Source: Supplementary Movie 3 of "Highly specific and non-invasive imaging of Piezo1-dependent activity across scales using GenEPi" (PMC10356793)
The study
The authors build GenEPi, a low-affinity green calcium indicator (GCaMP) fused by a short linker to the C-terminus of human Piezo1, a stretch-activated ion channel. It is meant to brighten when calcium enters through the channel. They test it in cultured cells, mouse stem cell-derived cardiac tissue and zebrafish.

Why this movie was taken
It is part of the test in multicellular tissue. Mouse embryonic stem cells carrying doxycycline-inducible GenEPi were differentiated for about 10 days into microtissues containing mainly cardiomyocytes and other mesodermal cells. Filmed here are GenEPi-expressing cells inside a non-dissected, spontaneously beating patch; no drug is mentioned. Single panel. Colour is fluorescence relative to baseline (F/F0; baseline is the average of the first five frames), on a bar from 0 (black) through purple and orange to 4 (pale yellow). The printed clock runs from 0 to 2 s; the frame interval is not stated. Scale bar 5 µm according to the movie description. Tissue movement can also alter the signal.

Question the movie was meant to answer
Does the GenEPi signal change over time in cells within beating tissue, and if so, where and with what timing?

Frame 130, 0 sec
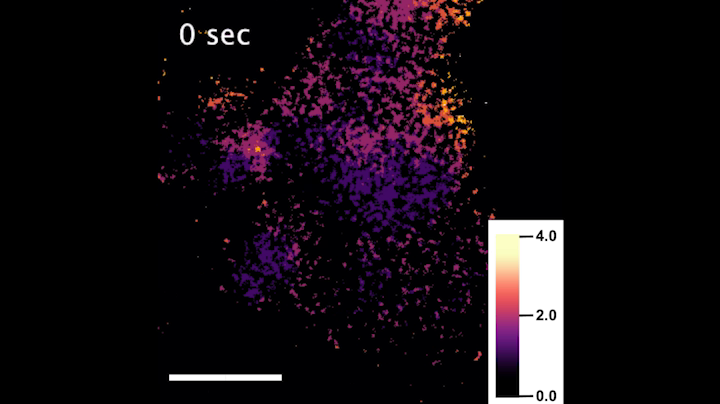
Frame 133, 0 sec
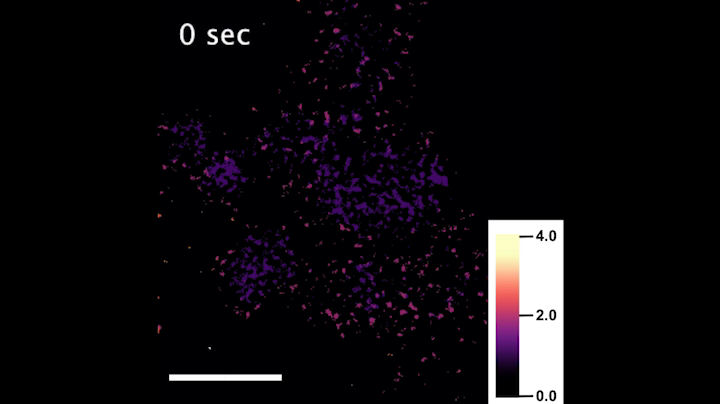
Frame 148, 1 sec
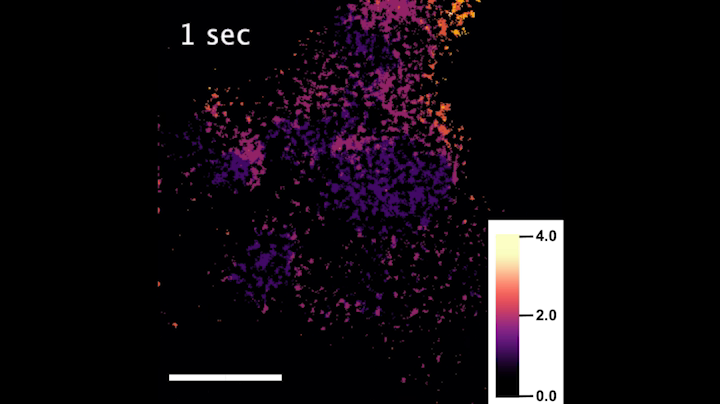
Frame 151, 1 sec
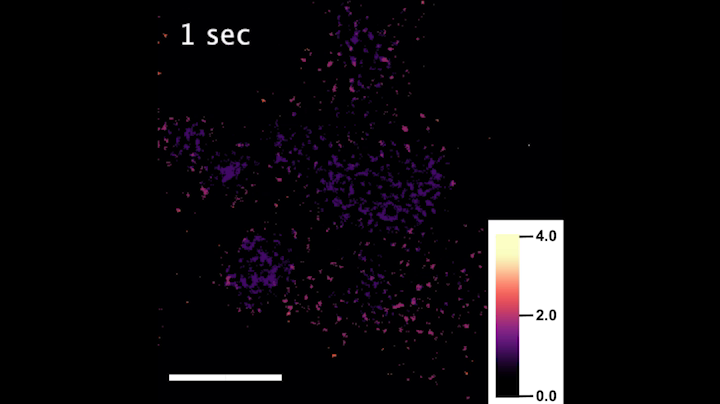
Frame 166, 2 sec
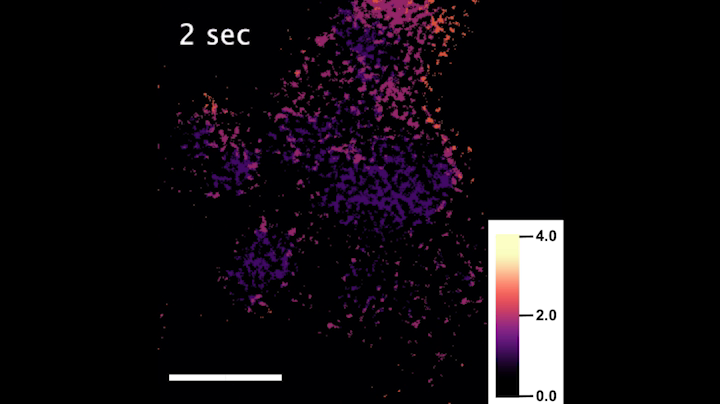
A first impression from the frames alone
The apparent lower-tissue-first sequence may be a line-scan effect: each beat may be split across two successive scans. Seen: just before each main rise, spots brighten only near the bottom of the field, faintly in 127, more in 145 and strongly in 163. In the next image the upper tissue and outer margin are bright, while the bottom is near its resting state. Before the third rise the lower cluster had shifted but the two upper clusters had not. Inference: if a point-scanning microscope reads lines from top to bottom over much of the roughly 0.13-0.14 s interval, a brief contraction starting late in one scan would affect the bottom of that image and the top of the next. This needs neither a slow calcium wave nor regional sequence, and part of the contrast between upper tissue and central patch could be time within the scan rather than place. The acquisition mode is not given, so a real lower-to-upper mechanical sequence remains possible. If scanning is the cause, each line carries sub-image timing.

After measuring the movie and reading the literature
Beat order likely comes from line-by-line scanning
In this film of beating heart-like tissue the bottom seems to respond before the top, clearly in one of three beats, but the microscope probably records each picture line by line from top to bottom, so a brief beat can be split across two pictures.

Does the lower tissue in this beating patch respond before the upper tissue, or does the microscope make it look so? First, what cannot be tested: the scan mode of Movie 3 is not stated and no rotated or reversed scan exists.

Movie 3 contains 20 distinct images and three beats. In 3 of 3 beats the top of the field goes from rest to strongly raised in one image (z 41-47) and back. The preceding lower-field change is clear in only 1 of 3: before the third rise the bottom corner reaches z 9.1, and lower tissue is displaced 17.3 pixels against a rest maximum of 4.7, while upper tissue moves 5.3. The second beat is marginal and the first is noise. The observation is therefore partly confirmed.

The strongest evidence for scanning comes from a sister film, not this one. In Movie 2, brightfield of one similar patch, contractions are straight horizontal bands that change height from beat to beat. Reading rows from top to bottom places 41 of 42 bands within 0.1 frame of a regular rhythm; reverse reading, image number alone and 300 row shuffles all do at least five times worse. Four of about 46 expected beats were missed, all starting near the bottom of the frame.

The same field as Movie 3 appears in Fig. 4a at two other beats. At 22.1 s all heights respond; at 22.9 s the top is near rest while middle and bottom respond. So different regions respond on different beats. Methods name laser-scanning confocals at maximum speed.

Some measurements do not fit neatly. In the third beat displacement begins around row 205 but brightening only near row 370. The bright zone ends no higher in beat 3 than in beat 2, one other corner patch changes in the opposite direction, and the event looks longer at 22.1 s than in the movie. Real regional differences, or motion leading fluorescence, may sit on top of the scan effect.

I judge scanning about 88% likely, by inference from Movie 2 to Movie 3. Whether the brightening is Piezo1 calcium or tissue moving into dim pixels is untested. In-frame artefacts in laser scanning of beating hearts are known; only the application here is new. Regional order in this movie should not be read as biology until rows are placed in time. Scanning again with the field rotated by 90 degrees would settle it.

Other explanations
(a) Real lower-to-upper mechanical or calcium sequence: about 7%. For: only three beats, one scan direction; image 14 itself fits it. Against: Fig. 4a shows upper and lower tissue bright together at 22.1 s; about one frame (inferred 0.13 s) to cross under 20 microns would be very slow for coupled cardiac tissue (established knowledge); Movie 2 shows what scanning does in this preparation. Fig. 4a 22.9 s alone does not exclude it.
(b) Noise or compression: about 5% as the account of the whole pattern. It suffices for 127 and perhaps 145, not for 163 (z 9.1; 17.3 px against 4.7 rest maximum).
(c) Camera sampling with a global shutter but no real wave: included in (a)/(b) remainder; Methods and Movie 2 argue against it, but Movie 3's own metadata are unseen.
(d) Motion or defocus, not Piezo1 calcium, causing the F/F0 rise: compatible with scanning and untested. All three main images are displaced 10-19 px on average; a reviewer raised motion artefact for the zebrafish heart.

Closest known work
Nearest opened: PMC4428079, review of laser scanning microscopy of the beating heart. Same: point scanning gives in-frame motion artefacts, and raster segments can be assigned to cardiac phase and recombined. Different: in vivo heart stabilisation; no GenEPi and no false regional order. What is left as new is only the application to these GenEPi movies.
PMC10356793 (opened): source; does not state it in passages read.
Not opened, search abstracts only: PMC6079295 (GCaMP6f in beating mouse heart), PMC13289718 (rolling-shutter correction), PMC4280886 (motion-corrected calcium imaging in myometrium).

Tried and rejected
A check strip displacements were invalid (non-zero black made mask edges dominate); redone with black subtracted. Strips at rows 30-65 and 300+ have little texture and one railed at the search limit, so were excluded in a check. The row kymograph missed the corner because its mask removed columns beside the colour bar. The a check fit used 23 selected bands (SD 0.038); replaced by all 42. Movie 2 mean interval in a check was inflated by missed beats. My first report gave the left-right median difference as about 2 rows; it is about 3, with seven larger outliers. Movie 4: largest within-image band jump median 0.34 against 1.86 in Movie 2, but its neighbouring-band correlations are irregular (-0.65 to 0.94) and specimen and motion differ, so it is weak evidence.

